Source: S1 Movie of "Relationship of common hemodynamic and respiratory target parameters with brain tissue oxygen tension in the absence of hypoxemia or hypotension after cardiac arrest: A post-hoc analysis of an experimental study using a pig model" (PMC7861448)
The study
Anaesthetised, ventilated pigs had 5 min of untreated, electrically induced ventricular fibrillation, then CPR until circulation returned, and were observed for 60 min. The authors ask how arterial pressure, blood oxygen, end-tidal carbon dioxide and cerebral microcirculation relate to brain tissue oxygen tension.

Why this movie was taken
It is the representative recording of the microcirculation of the parietal cortex, exposed through a 10-mm burr hole with the dura opened to show the pial vessels. A hand-held digital microscope (×250) gives a single colour view with no fluorescent marker. The field is about 1800 × 1000 µm; no scale bar or clock is visible in the two frames supplied. The caption says it covers the first 15 min after resuscitation; playback speed, cuts and exact frame times are not stated. From such videos the authors scored flow in vessels under 20 µm wide and counted perfused capillaries.

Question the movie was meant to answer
Do the perfusion and appearance of the cortical surface and its small vessels change during the first 15 min after resuscitation, and if so how?

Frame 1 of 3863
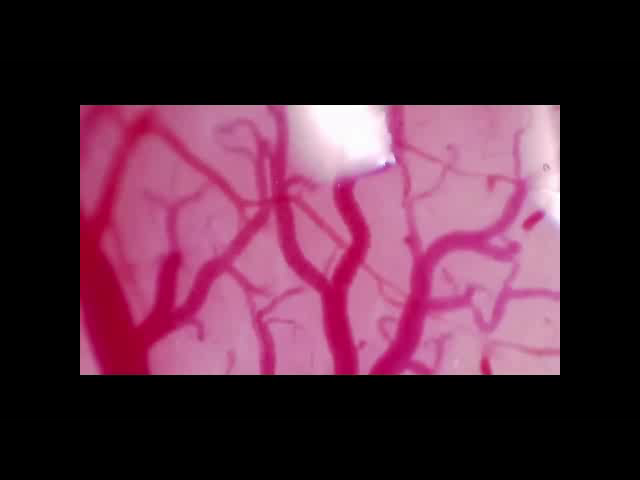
The exposed parietal cortex is supplied and drained by the pial network, whose vessels stand out because haemoglobin in their red cells absorbs light. Pial arterioles normally feed penetrating arterioles and the cortical capillary bed, and venules collect the blood back to the surface. Arteriolar smooth muscle adjusts its tone to pressure, carbon dioxide and neuronal demand, which keeps oxygen delivery matched to use. Five minutes of ventricular fibrillation stops that delivery. The experiment asks how well flow and oxygenation recover once the heart beats again, since in other cardiac arrest studies early hyperaemia, delayed hypoperfusion and patchy capillary no-reflow have been described.

Here, presumably early after resuscitation, the surface vessels are open and filled with blood: wide trunks, roughly 100 µm or more across, join branches that taper to twigs near 20 µm. The broad, curving, converging trunks are probably venules, and the thinner, straighter vessel crossing them probably an arteriole, though flow direction would be needed to confirm this. The cortex between them is evenly tinted without obvious pale patches or haemorrhage, consistent with blood in the unresolved capillaries. Glare hides one vessel segment, so its apparent end is not an occlusion. Filling alone does not prove flow, because stagnant blood would look similar in a still.

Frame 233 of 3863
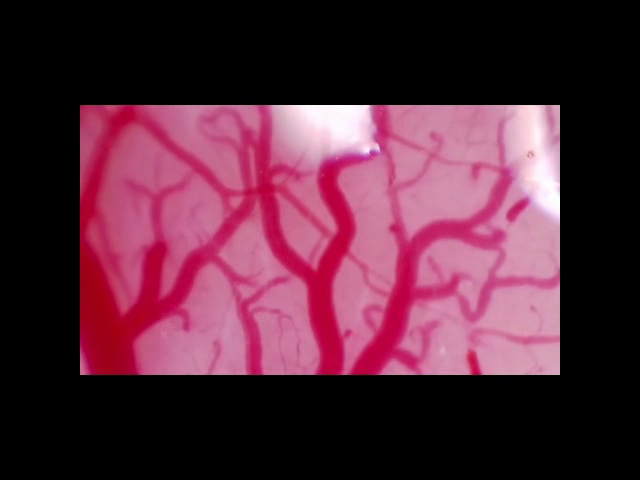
The cortex's venous blood is probably reoxygenating as restored heartbeats push freshly oxygenated blood through the capillaries. An on-screen label reading 30 s after return of circulation confirms the early timing. Over this interval the broad converging trunks lose the bluish tint expected of deoxyhaemoglobin and take on the hue of oxyhaemoglobin. The shift is gradual and uneven: the middle trunk changes sooner, while the trunk to its right still lags. This staggering, with glare remaining white, argues against a camera colour shift alone, though that could contribute.

Not all of the network is refilled. Below the small loop beside the right trunk, a dense, bright column lies in line with the loop's descending continuation but is cut off from it by a pale gap of roughly 0.1 mm. It barely moves through the interval, so it is probably a nearly stationary plug of packed red cells in a stem that otherwise holds plasma or no flow.

Rising venous oxygen could reflect greater inflow, ventilation with added oxygen, or reduced extraction by injured tissue, so it does not by itself prove hyperaemia. Trunk diameters show no clear change. Fine vessels appear more distinctly, but sharper focus explains this without capillary recruitment.

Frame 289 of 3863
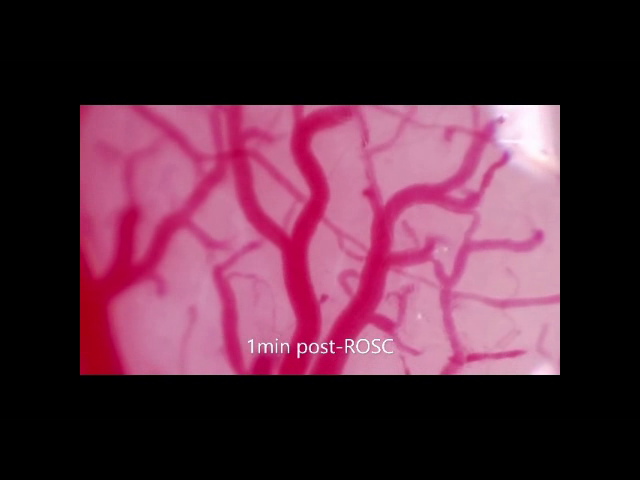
By the 1-minute label, red-cell columns have probably re-formed in two small pial branches, as expected if restored pressure is refilling them. The stem below the right trunk's small loop was empty for about 0.1 mm thirty seconds earlier, apart from the dense isolated plug; now an even column runs from the loop down through that gap. No glare crossed this stretch and its neighbours were already in view, so refilling is the likelier explanation. The plug has lost its bright, dense look and matches the loop, which fits stagnant cells having been washed on. A cut hides the change itself.

The second case is weaker. The right trunk's side branch, which had ended short of another isolated blood-filled segment near the glare, now runs into it, but shifted glare and tissue position could have revealed that link.

The middle trunk still looks better oxygenated than the right trunk's branches. A slight bluish shift also affects the tissue, so it cannot be read as venous desaturation. Trunk calibres are steady, with no obvious dilation or constriction.

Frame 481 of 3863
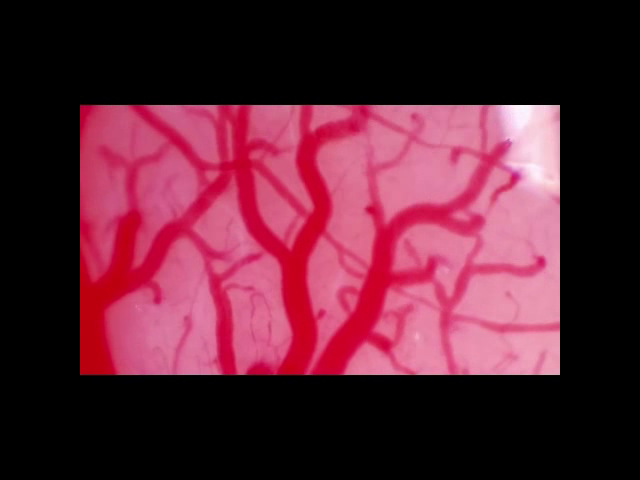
The cortex's venous blood probably continues to reoxygenate, now including the right trunk and its branches. Before the cut, they lose their residual bluish tint gradually; after it, they nearly match the middle trunk, so the venous lag has largely closed. This fits restored flow delivering more oxygen than the tissue extracts. The abrupt reddening at the cut also affects the tissue, so it may come from the camera, lighting or added capillary blood.

The small branch beyond the right trunk's loop now thins to a faint thread near its junction, after its column had appeared to break and rejoin. This weakens the earlier suggestion of lasting refilling: red cells may be passing intermittently, though altered focus or tissue position could do the same.

Slender loops roughly 10 µm wide stand out beside the left lower branch, but they were already faintly present and focus has sharpened, so recruitment is unproven. Trunk calibres remain essentially steady, with no clear evidence of venular distension.

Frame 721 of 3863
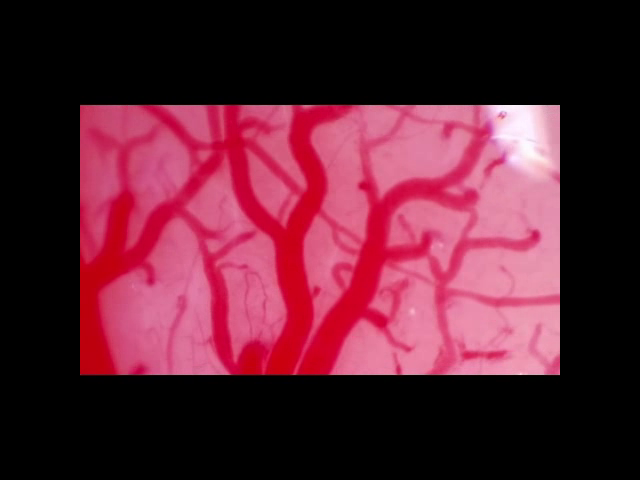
The cortex's surface circulation first holds its recovered state through the 2-minute recording and then, across the jump into the next minute, its veins become fuller. Within the 2-minute clip the trunks keep their calibre. After the cut the middle trunk has widened from about 105 to 113 µm, and the right trunk and the middle trunk's right limb widen by a similar few to ten per cent. Colour hardly changes at this cut and magnification is nearly the same, so this is probably real distension of thin-walled venules by greater outflow from the capillaries, as early hyperaemia would produce. Higher venous pressure could do it too. The thin crossing vessel, probably an arteriole, stays near 35 µm.

The middle and right trunks keep closely matched oxyhaemoglobin hues, so the earlier venous lag does not return. This fits oxygen delivery exceeding extraction.

The branch beyond the right trunk's loop still tapers to a thin thread near its junction, and the slender loops beside the left lower branch persist, so they remain filled with red cells. The dense, ragged-edged streak of blood, possibly extravasated, was already there a minute earlier and comes back into view as the field moves, so it is not fresh bleeding.

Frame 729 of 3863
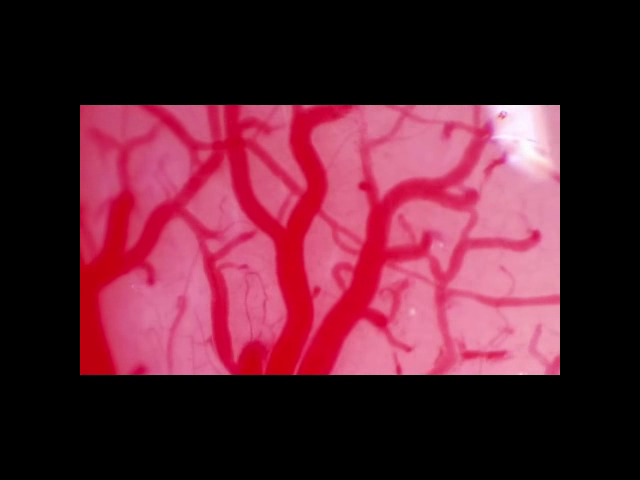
The cortical surface circulation shows no resolvable change over these eight frames. The pial trunks and the thin vessel crossing beneath them keep their calibre, and the middle and right trunks stay matched in oxyhaemoglobin hue, so venous oxygenation appears to be holding. The interval is probably too brief for arteriolar smooth muscle to change its tone visibly, so this steadiness says little about whether vascular control has recovered.

The branch beyond the right trunk's loop remains filled, as do the slender loops beside the left lower branch. Neither shows a new break in its red-cell column, so the suggested intermittent filling gains no support here. A few fine twigs near the left branches look slightly crisper, more likely from focus than from newly perfused capillaries. Persistent filling still cannot distinguish flowing from stationary blood, because individual red cells or plasma gaps cannot be followed.

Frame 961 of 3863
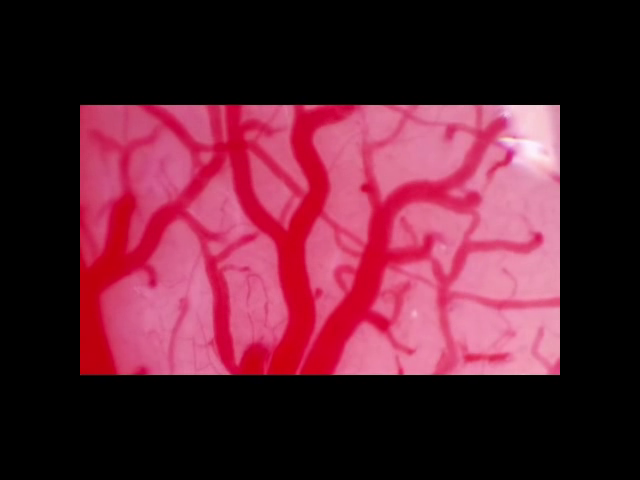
The cortex's surface circulation still holds its recovered state past the 3-minute label. The middle and right trunks remain matched in oxyhaemoglobin hue, so venous blood shows no sign of desaturating again, as it might if flow fell while the tissue kept extracting oxygen. The thin vessel crossing beneath them, probably an arteriole, neither widens nor narrows visibly. Early hyperaemia described in other arrest studies could still be present, because flow can rise through higher pressure or through dilation too small to resolve here.

The branch beyond the right trunk's loop stays continuous throughout, further weakening the idea of intermittent filling, and the slender loops beside the left lower branch also remain filled. The ragged blood streak does not lengthen or spread, which argues against active bleeding from it. The right trunk's upper branch appears longer only because glare has moved off it. The slight deepening of tissue colour is shared across the field, so it is not good evidence of added capillary blood.

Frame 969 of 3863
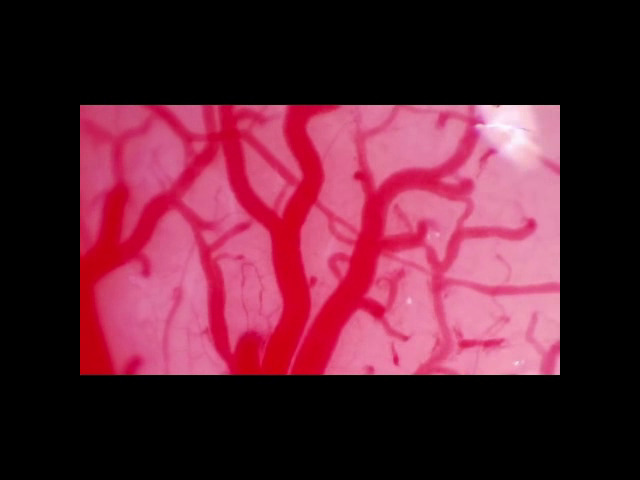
The cortex's surface circulation keeps its well-filled state from the 3-minute to the 4-minute recording. The whole pial network jumps together early in these eight frames and the label then changes, so this is a cut and the two views lie about a minute apart, long enough for arterioles and veins to respond.

They change little. The middle trunk goes from about 113 to 116 µm and the other trunks gain a similar few per cent, a possible small continuation of venous filling, while the thin crossing vessel stays near 36 µm. Matched oxyhaemoglobin hue in the middle and right trunks shows no sign that venous blood is desaturating again. The branch beyond the right trunk's loop and the slender loops near the left lower branch remain filled with red cells. The right trunk's upper branch looks cut short again, but glare now covers its end, so it has not lost its blood. A short, dense, tapering blood-filled spot is more fully exposed near the ragged streak because the field moved; it may be a diving vessel or a little extravasated blood, and is not evidence of new bleeding.

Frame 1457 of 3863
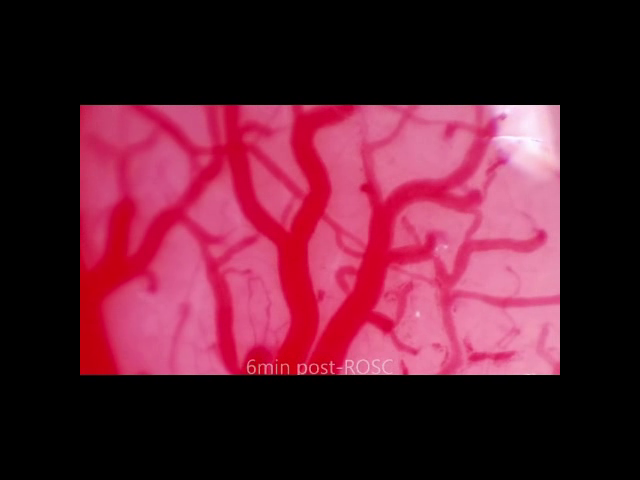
The cortex's veins stay full, and probably fill slightly further, from the 4-minute to the 6-minute recording. The middle trunk goes from about 116 to 121 µm and the right trunk from about 88 to 91 µm, while the thin crossing vessel holds at 36-37 µm, its widest. Each step is small, but the same direction in neighbouring veins fits continued high outflow. The middle and right trunks keep their matched oxyhaemoglobin hue, giving no sign that falling flow is leaving venous blood more desaturated. The branch beyond the right trunk's loop stays filled. The slender loops near the left lower branch persist but blur as focus shifts, so they have not clearly emptied.

The new feature comes late, between the 5- and 6-minute labels: a ragged strand near the glare now reaches toward the blunt end of the right trunk's upper side branch, and dark flecks line the small descending branch. These are probably red cells lying outside vessels on the pial surface, either newly leaked or redistributed in surface fluid. Sharper focus there could also expose older blood, so fresh bleeding is unproven.

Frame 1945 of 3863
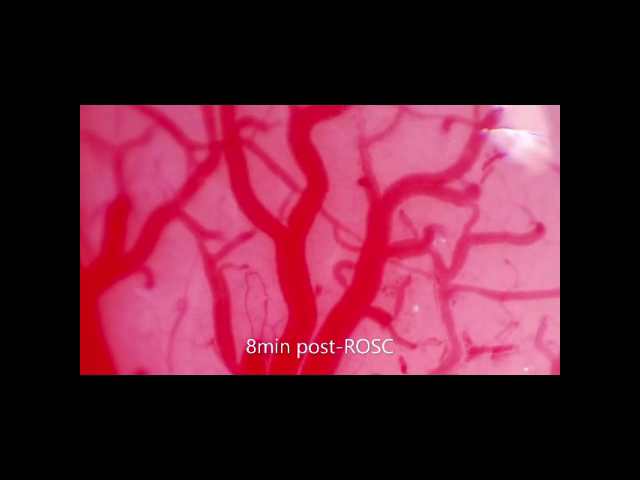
The cortex's surface circulation stays at a well-filled plateau from the 6- to the 8-minute label, with no sign yet of the delayed hypoperfusion described in other arrest studies. The middle trunk levels off near 123 µm and the right trunk near 92 µm, so venous filling has stopped rising. Their matched oxyhaemoglobin hue shows no renewed desaturation, although falling flow could be masked if injured tissue also uses less oxygen. The thin crossing vessel may be starting to tighten: it ends about 3 µm narrower, near 34 µm, which is close to the resolution limit, and the probable arteriole running sideways at the edge keeps its calibre but becomes slightly paler.

The slender loops near the left lower branch stay filled and become crisper along with neighbouring vessels, supporting the view that their earlier blurring was focus rather than emptying. Their filling still does not prove that red cells are moving.

The ragged strand near the glare does not lengthen, and the flecks beside the descending branch do not spread, nor does the dense streak below. This weakens the suggestion of fresh leakage and favours older or redistributed surface blood.

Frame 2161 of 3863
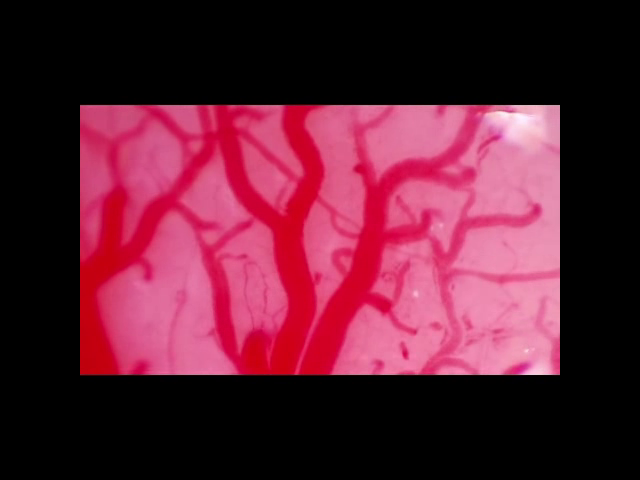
The cortex's probable arterioles are beginning to narrow as the recording passes from the 8- to the 9-minute clip. The thin crossing vessel goes from about 34 to 31 µm and the sideways vessel at the edge by a similar amount, and both carry a paler column. The middle trunk stays near 122 µm, and its right limb and the right trunk lose only a few per cent, so any fall in inflow has barely reached the veins. Their matched oxyhaemoglobin hue gives no sign of desaturation. Rising smooth-muscle tone is one explanation; falling arterial pressure leaving thin vessels less full is another.

Blood outside the vessels is also being lost or redistributed. The dense, ragged streak near the descending branch becomes a faint, broken line after the cut while neighbouring vessels remain sharp, so focus is an unlikely explanation. Loose red cells carried off by surface fluid, or rinsing of the cortex, would fit; a perfused vessel would be less likely to fragment this way. Some flecks persist, as does the ragged strand near the glare, and nothing suggests continued bleeding.

The slender loops near the left lower branch remain filled. The blunt, blood-filled vessel below them was hidden by the label, so it is not newly filled.

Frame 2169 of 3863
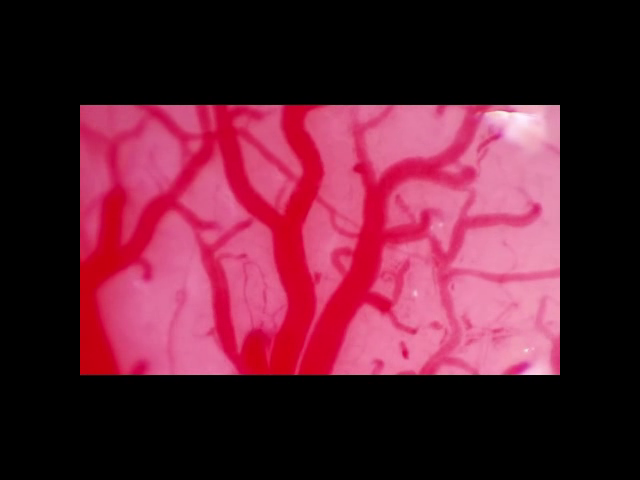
The cortex's surface circulation shows no resolvable change over these eight frames. The middle and right trunks keep their calibre and matched oxyhaemoglobin hue, and the thin crossing vessel shows no change in tone. The branch beyond the right trunk's loop and the slender loops near the left lower branch also stay filled with red cells. One fine twig above that loop looks slightly more granular, but this is too small and brief to show its red-cell column breaking up.

The probable extravasated blood is steady too. The faint, broken remnant of the dense streak neither fades further nor refills, and the ragged strand near the glare keeps its length. The streak's earlier loss therefore does not continue as visible gradual clearance here, which fits removal around the cut, though so short an interval cannot exclude slow washout. Persistent filling still does not establish that blood is moving.

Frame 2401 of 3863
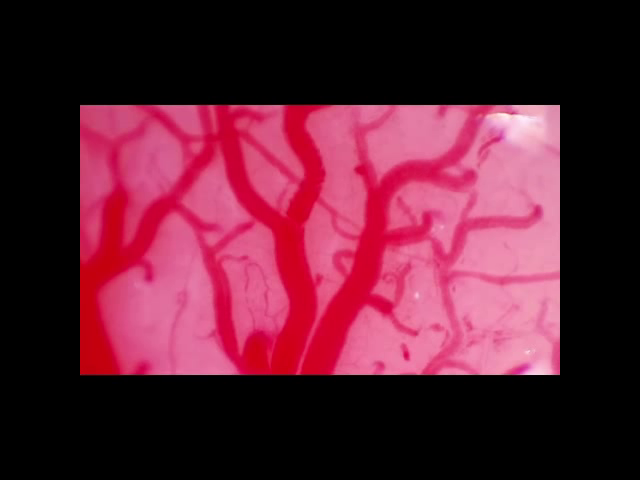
The cortex's surface circulation still looks filled and oxygenated through the 9-minute recording, but the smallest vessels show a first sign of sparser filling. In the slender loops near the left lower branch, roughly capillary-sized, one limb starts as a nearly continuous line and later breaks into short dashes with pale gaps, as expected when red cells pass in separate trains with plasma between them. Neighbouring fine vessels stay sharp, so defocus does not explain the gaps. A similar gap was present at 2 minutes, so this may be ordinary variation in red-cell traffic rather than failing flow.

The probable arterioles stay slightly narrower than at their fullest, the crossing vessel near 30 µm, with no further change here. The middle and right trunks hold their calibre and hue, so venous outflow shows no visible fall.

The right-hand limb feeding the middle trunk develops a notched outline and a pale seam at its junction. The notches accumulate along its edges through the clip while its width and hue barely change, so they are probably video compression and not constriction or a clot. The extravasated-looking flecks and streak remnant do not spread.

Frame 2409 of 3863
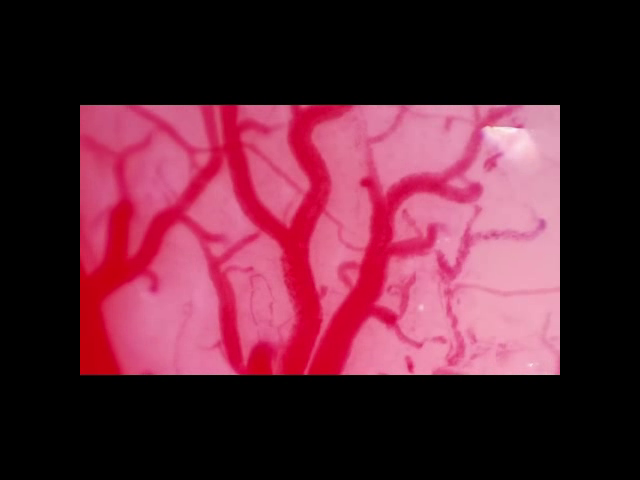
The cortex's probable arterioles have narrowed sharply, and flow in the small veins has become visibly slow. These frames straddle the cut between the 9- and 10-minute recordings, so up to a minute separates them. The thin crossing vessel drops from about 30 to 23 µm and the sideways vessel at the edge from about 30 to 22 µm, both with much paler columns. Blurring would spread such a vessel and not thin it, so the loss is real. Vasoconstriction, or lower pressure leaving them underfilled, could each cause it.

The veins respond as if inflow has fallen. The middle trunk shrinks from about 122 to 109 µm, and the hooked branch beyond the right trunk's loop from about 44 to 35 µm. In that branch and its descending stem a smooth column becomes grainy with pale gaps. Fast-flowing blood normally looks smooth because its cells blur together, so visible clumps suggest sluggish flow with plasma between aggregates. The middle trunk's lower edge is stippled too, though video texture contributes.

The right trunk stays filled and largely keeps its hue, as do the slender loops, so supply has not stopped. The strand near the glare is now a compact clump, fitting loose extravascular blood.

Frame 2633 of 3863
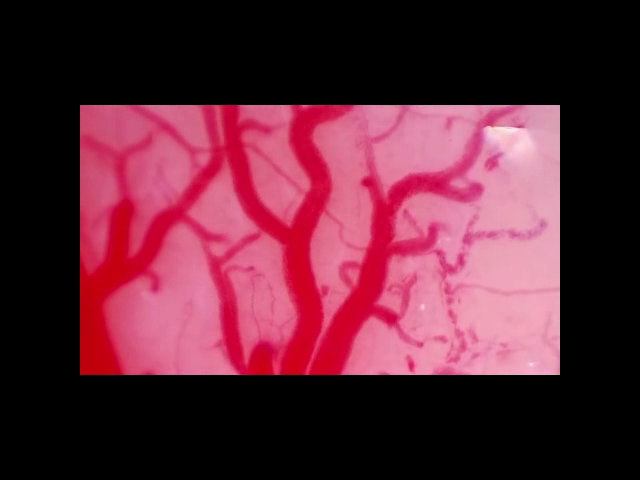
Venous flow in the small branch beyond the right trunk's loop is slowing almost to a halt. Around the 10-minute label its clumps can be followed travelling along the hooked limb toward the bend and down the descending stem. This convergence toward larger vessels identifies it as a venule. Their advance then shrinks steadily, from roughly 10 to 4 µm per seven frames in the hook and from 8 to 2 µm in the stem, while pale gaps between the clumps widen, the upper stem fades and the hooked branch's dark, bluish tip pales. So red cells are arriving in fewer packets and leaving more slowly, and mostly plasma enters between them. A plug is not needed to explain this, because the whole column decelerates together.

The cause probably lies upstream: the crossing and sideways arterioles stay thin, near 22 µm, and their columns fade a little more. Falling driving pressure or rising venous pressure would act the same way.

The larger trunks keep the reduced calibre and oxyhaemoglobin hue they had at the start of the clip. The right trunk's upper branch roughens, perhaps an early sign of slowing there. The slender loops remain visible, so lost capillary flow is unproven.

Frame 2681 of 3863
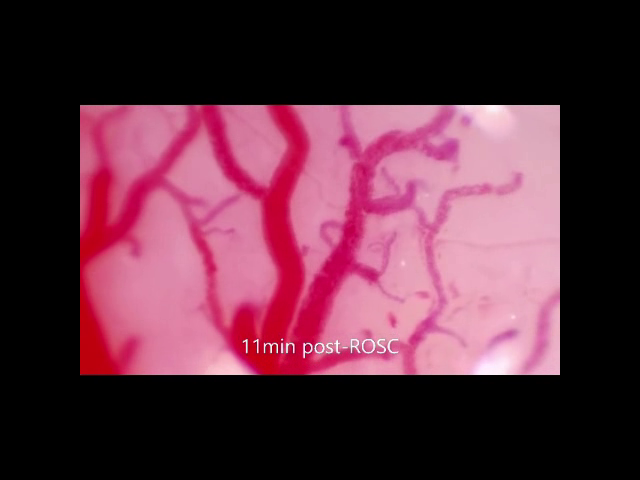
By the 11-minute label the arterioles have almost lost their red-cell columns, and blood in several small veins is running backward. Across a cut, the crossing and sideways vessels fade to barely visible lines. At the same time clumps in the hooked branch travel from the bend toward its tip, those in the descending stem move up, and those in the right trunk's upper loop and the left lower branch also move upstream. Only the left limb of the middle trunk still drains forward. Venous blood reverses when pressure at the branch end falls below that in the larger veins, so collapsing arteriolar inflow is the likeliest reason; a rise in venous pressure, or pressure on the cortex from the hand-held microscope, could contribute.

The right trunk and its side branches are bluish and coarsely granular while the middle trunk stays smooth and oxygenated by hue, as slower transit, greater extraction and aggregation would produce. The hooked branch's column is continuous again, but it is refilling from the venous side and is not better perfused. The left limb and the left lower branch carry thinner columns, while the middle trunk holds near 110 µm. The slender loops are no longer visible, though that region is softly focused.

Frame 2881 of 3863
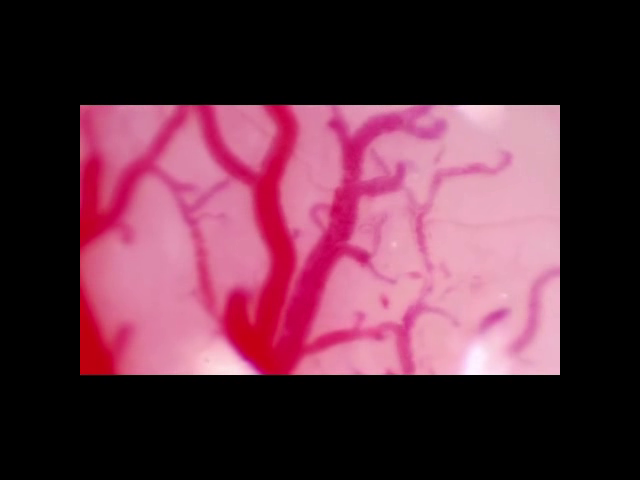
Backward flow continues in the small side veins but weakens in the right trunk. Clumps in the hooked branch still run toward its tip and those in the descending stem still climb, draining the stem's lower part, which thins, pales and breaks up. In the right trunk's upper loop the reverse movement slows to about a third of its starting speed, and lower down the trunk its texture turns and begins to move toward the confluence. The left limb of the middle trunk drains forward throughout and speeds up. Neighbouring territories are therefore recovering venous outflow at different times.

A thin pale seam runs from the right trunk's side branch down along the trunk and changes shape, as expected where two streams travel side by side without mixing.

The columns look smoother from early in the interval, but the whole field is softening, so this is mainly defocus and not evidence that red-cell clumps have dispersed. The trunk's upper part remains bluish beside the brightly oxygenated middle trunk, so slow transit or greater extraction persists upstream. The sideways and crossing arterioles stay at the limit of visibility, so no restored inflow can be seen. The middle trunk keeps its calibre.

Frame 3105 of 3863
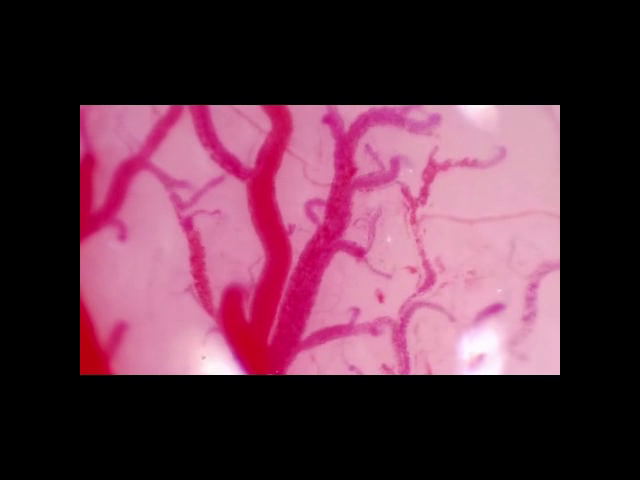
Flow in the small cortical veins stops and turns round during the 12-minute recording. When the vessels return to sharp focus after the cut, clumps in the hooked branch, the right trunk's upper loop and the left lower branch are still moving upstream. They halt together near the middle of the clip and then move downstream, slowly at first, while the left limb of the middle trunk drains forward throughout and accelerates. Because separate branches turn at nearly the same time, the cause is probably shared, such as a change in inflow or venous pressure, and not a plug in one vessel.

The thin sideways vessel roughly doubles its contrast over the same frames without widening and looks oxygenated. This fits an arteriole regaining red cells, so returning inflow may be what pushes the venous columns forward again.

The right trunk, the left limb and the left lower branch remain coarsely granular, and the middle trunk stays smooth and bright in the same focus, consistent with unequal flow. The right trunk's grain becomes finer late on, in step with its quickening. Beyond its loop red cells still travel in clumps with pale gaps, and the curved vessel at the edge fragments and pales toward its lower end. Trunk calibres hold.

